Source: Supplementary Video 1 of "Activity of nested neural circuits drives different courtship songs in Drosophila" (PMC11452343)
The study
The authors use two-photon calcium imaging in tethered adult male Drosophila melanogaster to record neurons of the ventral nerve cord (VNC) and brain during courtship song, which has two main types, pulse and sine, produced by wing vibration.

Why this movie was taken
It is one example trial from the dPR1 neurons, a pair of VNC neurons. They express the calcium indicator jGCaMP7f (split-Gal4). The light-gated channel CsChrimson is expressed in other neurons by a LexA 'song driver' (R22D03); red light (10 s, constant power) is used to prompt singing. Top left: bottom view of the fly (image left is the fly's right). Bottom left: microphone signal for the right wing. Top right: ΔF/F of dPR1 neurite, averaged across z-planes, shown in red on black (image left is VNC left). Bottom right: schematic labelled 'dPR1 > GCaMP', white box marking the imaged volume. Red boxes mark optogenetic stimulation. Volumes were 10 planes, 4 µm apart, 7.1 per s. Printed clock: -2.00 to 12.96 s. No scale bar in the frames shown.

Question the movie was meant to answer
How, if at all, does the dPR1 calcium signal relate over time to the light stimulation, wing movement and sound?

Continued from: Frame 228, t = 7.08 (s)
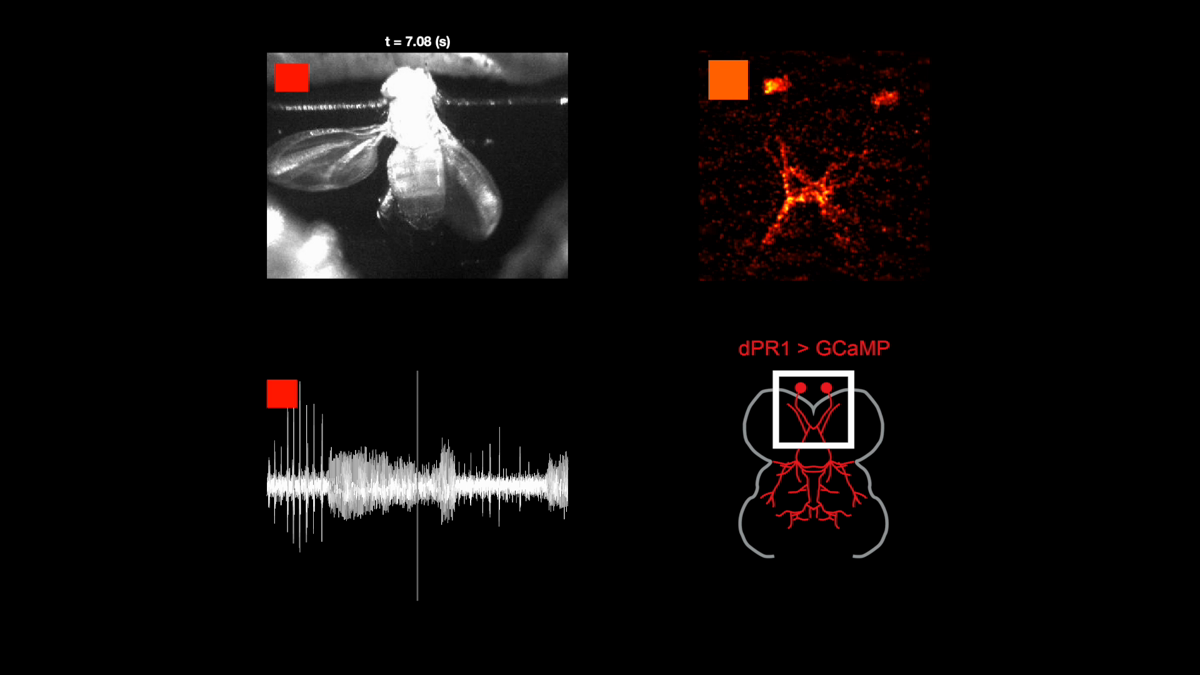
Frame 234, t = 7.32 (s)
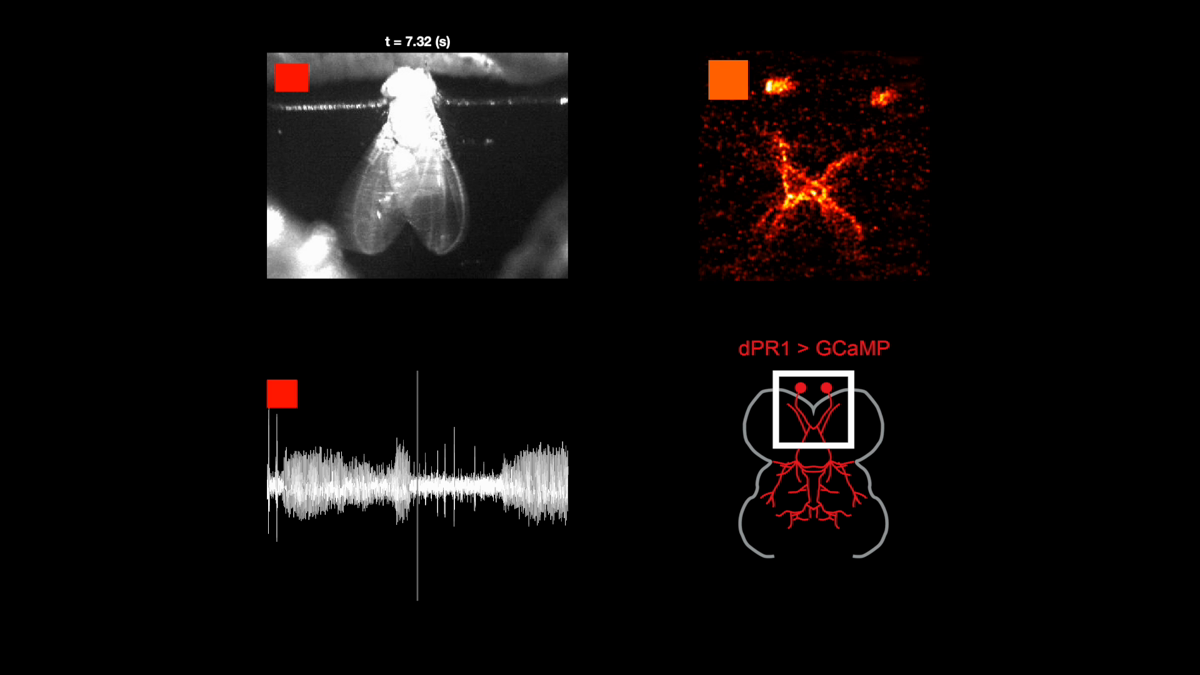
The song circuit ends its long sine bout and heads into pulse, and dPR1 is re-engaged around the switch. The hum swells from about 7.20 to 7.28 s, then stops. The left wing is farthest out at 7.20 s. Both wings draw in during the swell, from about 7.24 s, and by 7.32 s have swept back into a shallow V beside the abdomen. Faint pulses begin near 7.30 s, and a larger one crosses near 7.43 s.

dPR1 is still near its trough in the volume first shown at 7.20 s, with only a slight rise that is within flicker. In the next, first shown at 7.32 s, its neurites are roughly half as bright again, with the right branches, midline crossing and cell bodies gaining most and the left posterior branch least. This recovery therefore comes with the earliest pulses and with wing retraction rather than clearly ahead of them, unlike the upturn near 6.2 s. It fits a circuit-wide command that ends sine, folds the wings and recruits dPR1 together. One imaging volume spans all these events, so their order cannot be resolved here.

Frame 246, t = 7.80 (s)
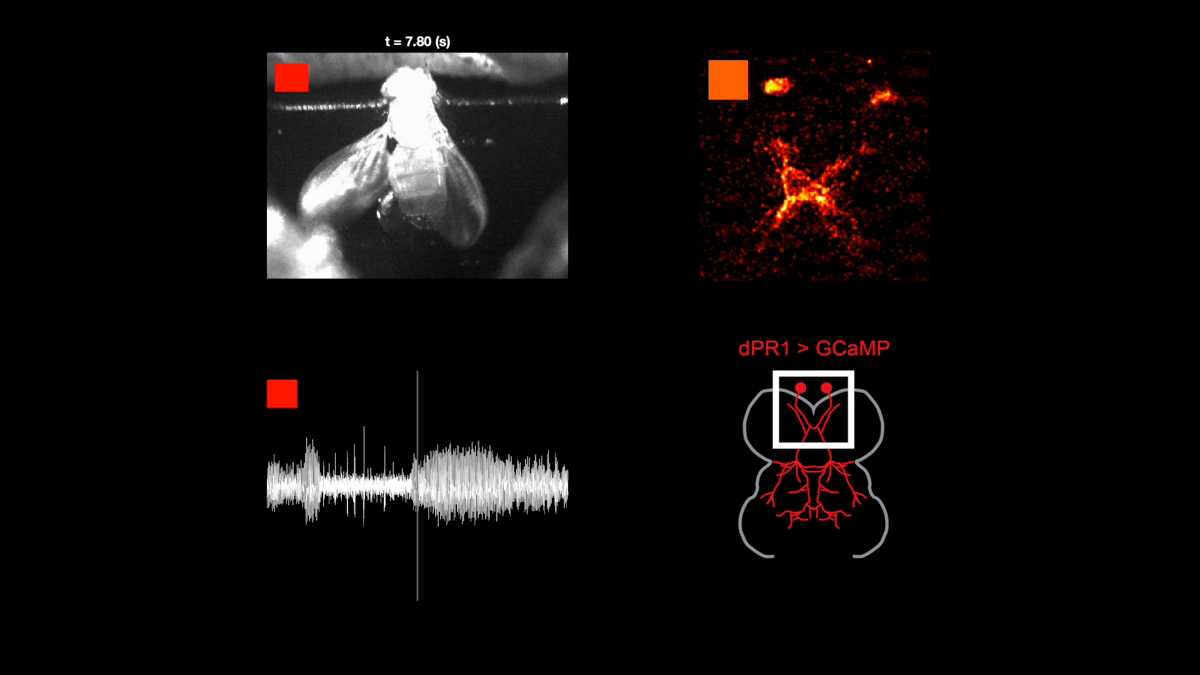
The song circuit produces a short, weak pulse train and then re-enters sine, while dPR1 stays active through the pulses and begins to fade at the switch. About five pulses pass between 7.36 and 7.63 s, far smaller than most earlier ones, yet dPR1's branches remain bright on both sides, close to their level in louder trains. Its calcium therefore does not scale simply with right-wing sound amplitude, which also depends on wing position and on any unrecorded left-wing output.

Both wings flick out at 7.36–7.40 s and are back in by 7.44 s without a matching calcium change. That flick is shorter than one imaging volume and calcium was already high, so it cannot rule wing retraction in or out as the trigger for the earlier rise.

After the last clear pulse, the right microphone is quiet for about 0.15 s. The right wing is already well out at 7.64 s, before the hum starts near 7.77 s. dPR1 has lost only about a seventh of its signal by the end of this gap, as slow calcium decay would allow. By 7.80 s the right posterior branch has thinned, but the crossing and left posterior branch remain bright, so the decline is only beginning.

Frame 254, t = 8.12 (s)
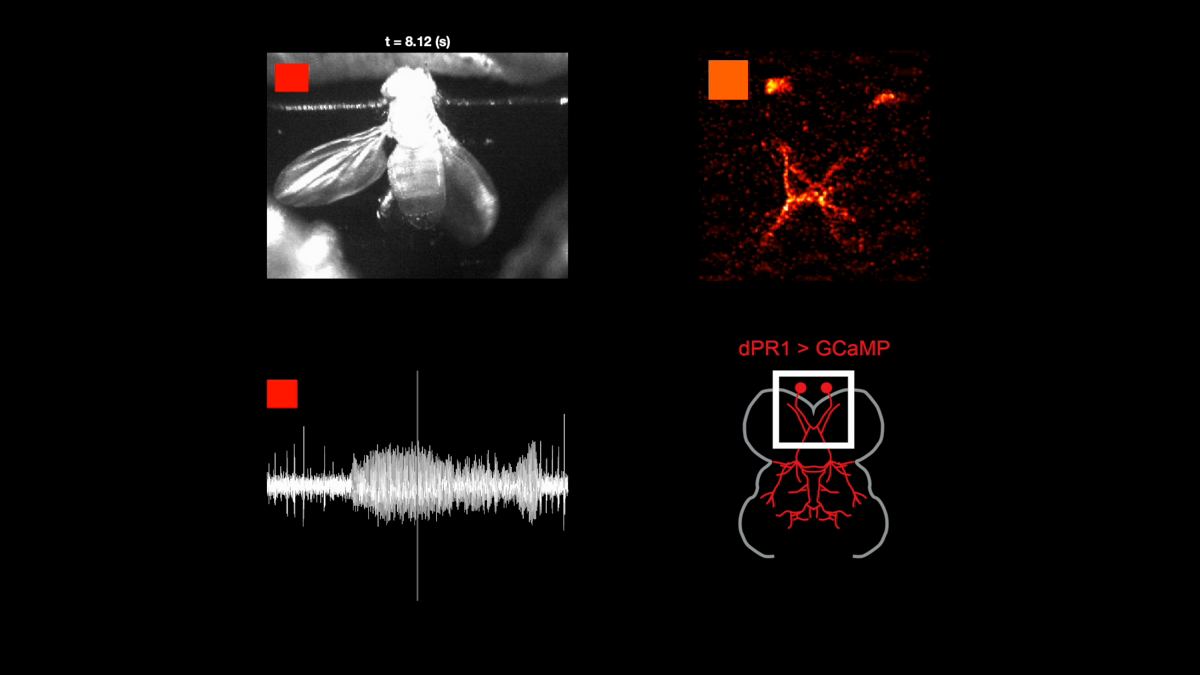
The song circuit settles into sine, and dPR1 calcium declines as the hum reaches full strength. The network is still bright at 7.84 s, then thins stepwise. By 8.12 s both anterior branches, the right posterior branch and the right cell body are dimmer, while the midline crossing, left posterior branch and left cell body persist. This is a partial fall about 0.5 s after the last clear pulse, again consistent with reduced spiking plus slow calcium and indicator decay, or with weak sine firing.

The contrast with the preceding train is useful: weak pulses accompanied bright dPR1, whereas this much louder sustained hum accompanies fading. dPR1 therefore does not report how strongly the right wing sings. The right wing meanwhile swings farther out and the left wing also moves outward, so wing motor drive continues without rising dPR1 calcium.

A terminal swell, then a pulse, lies roughly 0.6–0.8 s ahead, offering another test of whether dPR1 recovers before pulse begins.

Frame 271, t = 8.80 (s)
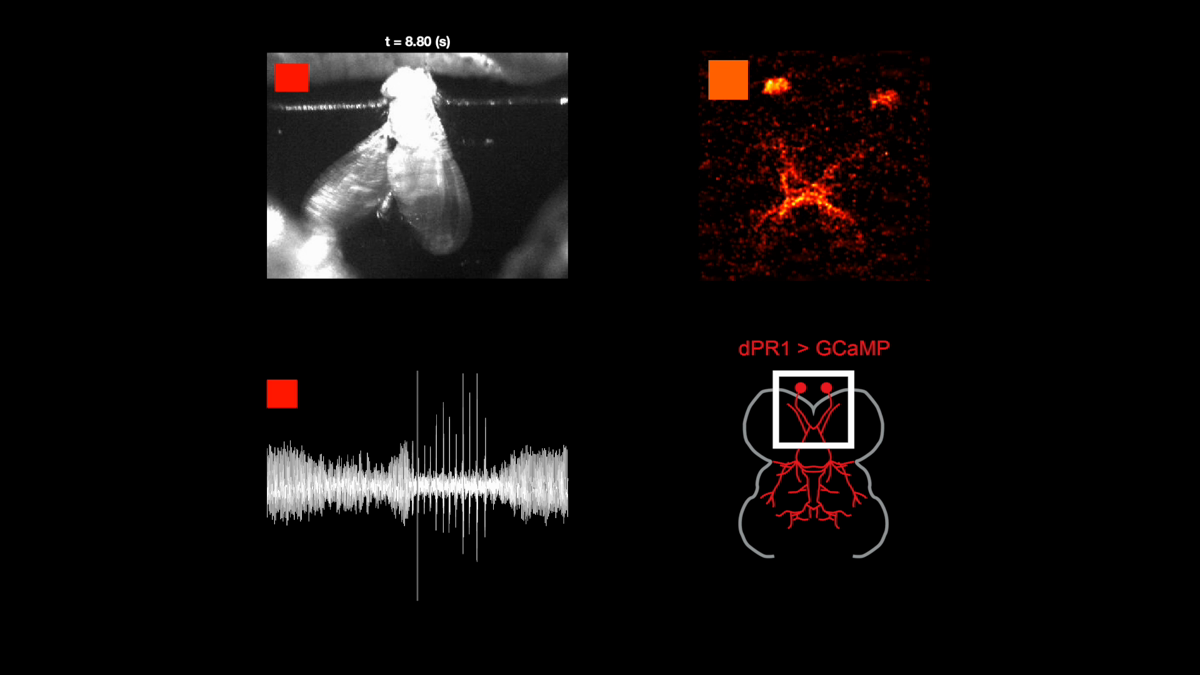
The song circuit finishes its sine bout and turns to pulse, and dPR1 recovers at the switch. As the hum weakens after about 8.25 s, dPR1 calcium stops falling and levels off. From 8.32 to 8.60 s the outer posterior branches are nearly lost in speckle, but the midline crossing, left anterior branch and cell bodies hold a nearly steady remnant, a little under half their pulse level. Pure decay should have kept sinking, so dPR1 may keep firing weakly in sine.

The hum swells from about 8.65 s and stops near 8.76 s. dPR1 brightens by about half in the volume first shown at 8.72 s, within the swell. The first small pulse crosses near 8.78 s and another just after 8.80 s. This again favours a central command that recruits dPR1 at the sine-to-pulse switch over feedback from pulse sound, but the lead of about 0.05 s is well under one imaging volume. Both wings start inward by 8.68 s, just before the recovery, so retraction or its motor command remains a possible trigger.

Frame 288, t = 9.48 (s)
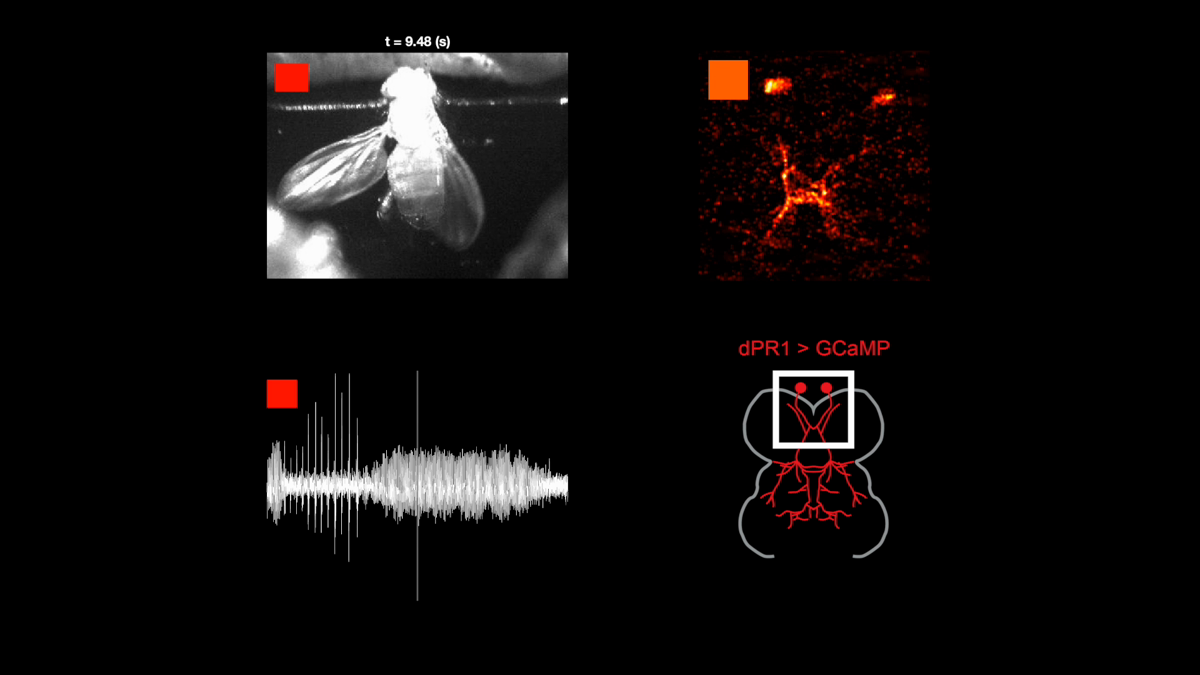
The song circuit completes a pulse train and returns to sine, with dPR1 calcium rising through the train and falling after it. About ten pulses, some 35 ms apart, pass between 8.84 and 9.16 s, growing from faint to among the largest in the song. dPR1's branches are clear on both sides by 8.92 s and strongest around 9.04–9.12 s, so the recovery seen just before the first pulse develops into a full response. The hum begins near 9.24 s. By 9.48 s the right-side branches and right cell body have dimmed, while the crossing and thinner left branches persist, as expected if spiking drops and residual calcium clears slowly.

The right wing, far out at 9.12 s, is drawn back at 9.24 s, yet dPR1 keeps declining afterward. Retraction alone therefore looks a less likely trigger, although the still-high calcium could hide a small response.

The coming hum tapers from roughly 10.0 s, when the 10 s light should end, offering a test of how song and dPR1 depend on the drive.

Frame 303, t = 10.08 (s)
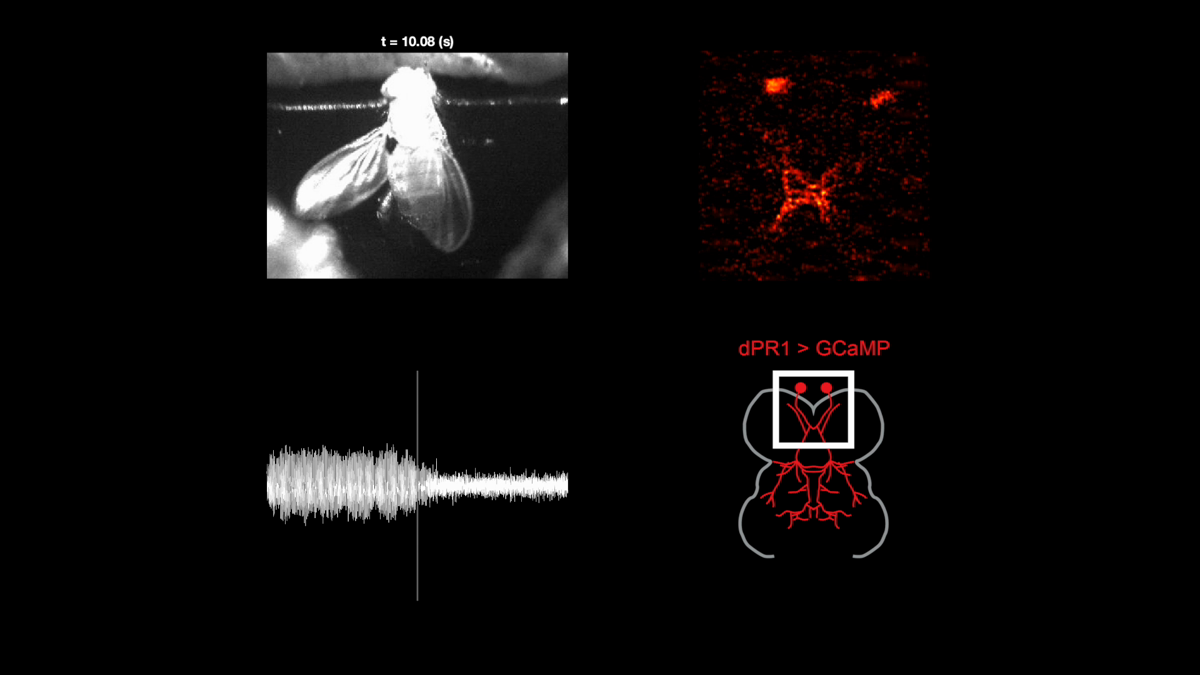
The song circuit stops soon after its optogenetic drive ends. The stimulation box is gone by 10.00 s, and the hum tapers from about then. It is clearly weaker, but not yet gone, at 10.08 s, with its tail reaching background roughly 0.15 s after light offset. CsChrimson neurons therefore seem to be needed to sustain this sine bout, with little persistence in the motor circuit. The right wing folds more slowly. It holds a steady angle until light offset, starts to drift inward only as the hum tapers, and is still partly extended at 10.08 s.

dPR1 falls early in this last hum and then almost levels off, losing less than a fifth of its remaining signal over the last 0.4 s of light. Its anterior branches and cell bodies are dim, while the midline crossing and left posterior branch persist. A near-plateau rather than a steady decay suggests that dPR1 still fires weakly in sine. There is no step at light offset in the volume shown. A modest swell near 9.9 s brings no clear dPR1 rebound, and no pulses follow, which weakens the swell itself as the trigger for earlier recoveries.

The trace ahead holds only the tail of the hum and then no song, so dPR1 should fade toward baseline if this is residual calcium.

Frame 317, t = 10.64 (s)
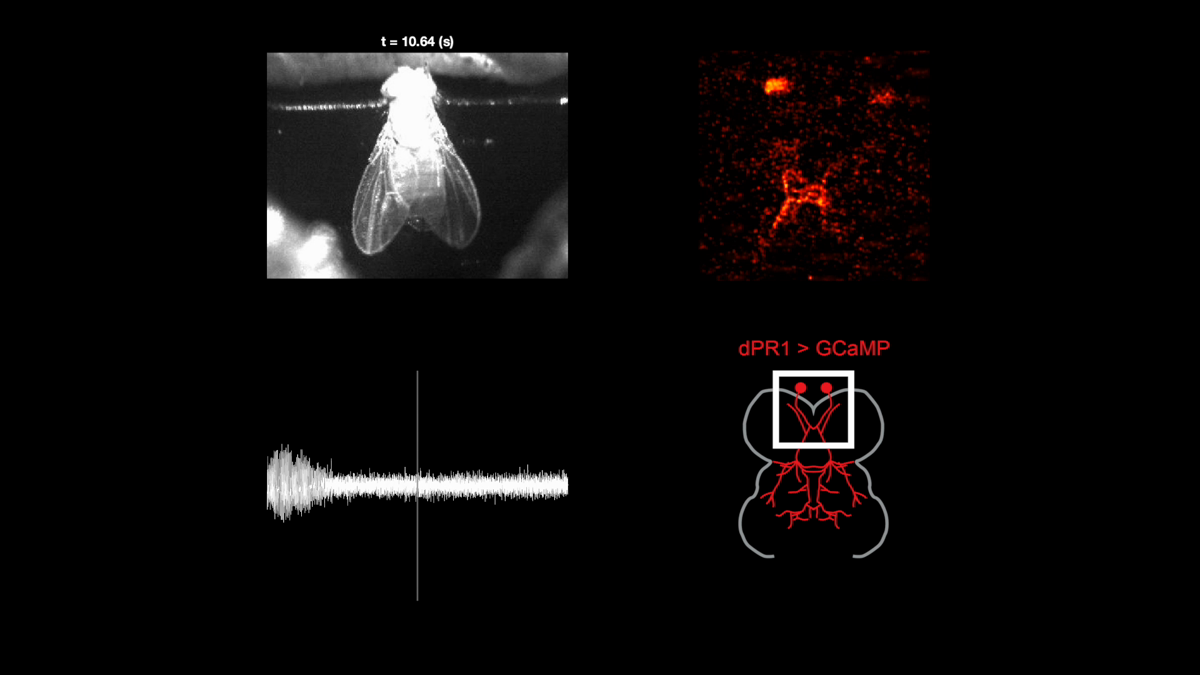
DPR1 shows a brief calcium rebound just after the light and then the song stop, so the simple fade I predicted is wrong. By 10.16 s, as the last of the hum dies away and the right wing is swinging inward, the right posterior branch starts to return. By 10.28–10.36 s all four branches are clear around a bright midline crossing, at about 60% of the level reached in pulse trains. The wings have snapped back over the abdomen at 10.24 s, blur briefly at 10.28 s and settle into a shallow V. The signal holds to about 10.40 s, then the outer branches and right cell body fade by 10.64 s, while the left cell body stays bright.

The microphone records no pulses, so the rebound needs neither pulse sound nor continuing light. Probably the end of sine releases dPR1 from mode-specific inhibition, allowing rebound spiking. Other work found evidence that pulse and sine circuits in the nerve cord inhibit each other and show post-inhibitory rebound (PMC10600009). A wing-folding command could recruit it instead. My "switch to pulse" explanation is therefore too narrow: the earlier recoveries may partly reflect sine ending or wing retraction. The event is small and spans only a few imaging volumes, so its order relative to folding is uncertain.

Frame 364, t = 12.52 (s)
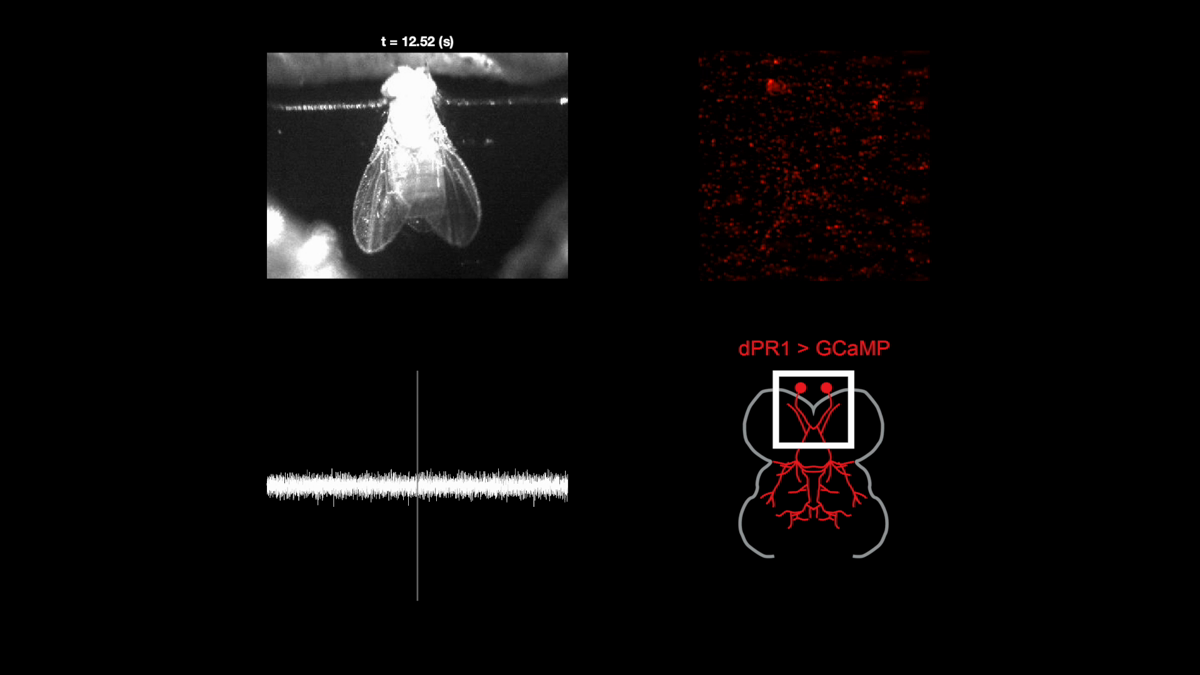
DPR1 returns nearly to baseline once the male stops singing, with no second rebound. All four branches are still faintly traceable at 10.96 s, but by 11.28 s they are nearly gone and by 11.60 s only a haze remains around the midline crossing. At 12.52 s the left cell body and perhaps a trace of the left posterior branch persist. Somatic calcium probably clears more slowly than neurite calcium because the soma has less membrane for its volume, though the left soma also started brighter.

The microphone records only background and the wings hold a steady shallow V, so this static posture does not itself keep dPR1 active.

The decay is a useful yardstick. Without light or song, the neurite signal halves about every 0.45 s at first. Late in the long sine bouts, before 8.7 and 10.0 s, it lost only about a tenth to a fifth in a similar time from the same level. The residual signal there is therefore unlikely to be leftover calcium alone. Probably dPR1 keeps firing weakly in sine, driven directly or indirectly by the light, rather than being fully silenced, though a slow indicator component cannot be excluded.

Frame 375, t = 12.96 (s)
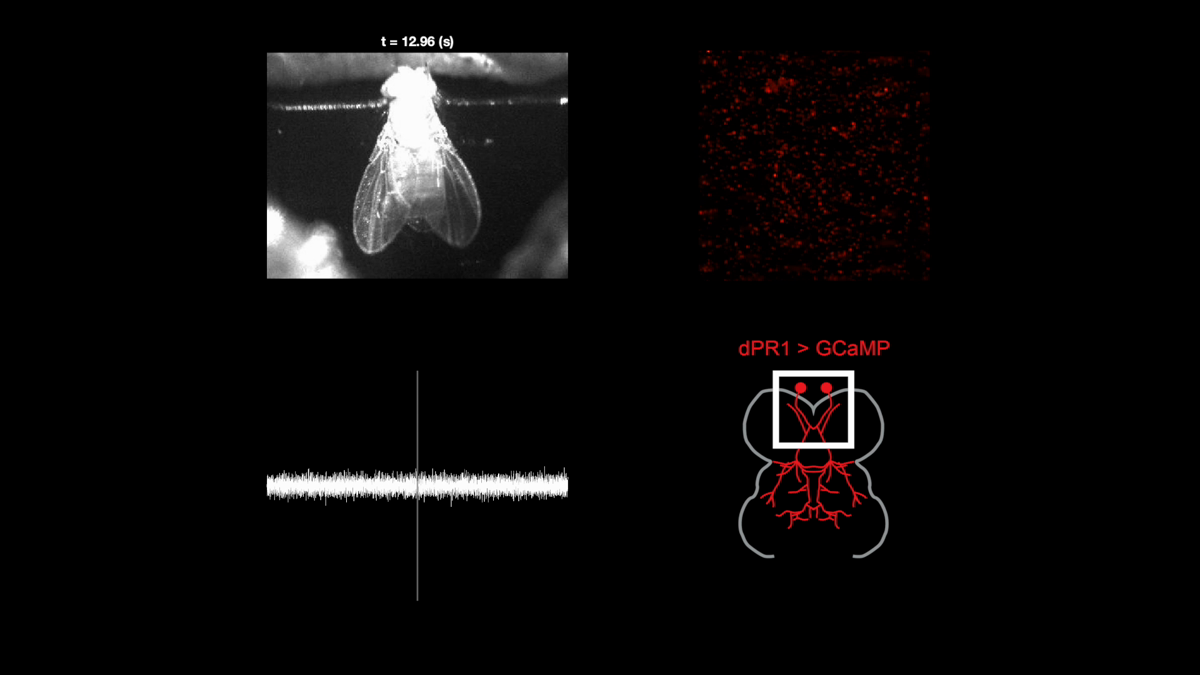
The song system has come to rest, and dPR1 calcium is back at or near baseline. The faint left posterior branch is lost in speckle by 12.68 s, and the left cell body dims to a weak smudge. That soma has outlasted the last rebound by more than two seconds, longer than the neurites, and slow somatic clearance probably explains this better than continued firing. The microphone records only background. The wings hold a shallow V close to the one before stimulation, with the right wing only slightly wider, so posture has largely reset along with dPR1.

Across this trial, dPR1 rose around pulse song and sagged during sine under constant light, so neither the light nor wing extension alone explains its activity. Pulse-preferring drive or inhibition during sine remains the likeliest explanation, probably with some weak firing left in sine. The small rebound after song ended shows that pulse sound is not required, and one trial cannot settle the mechanism or whether dPR1 drives pulse.

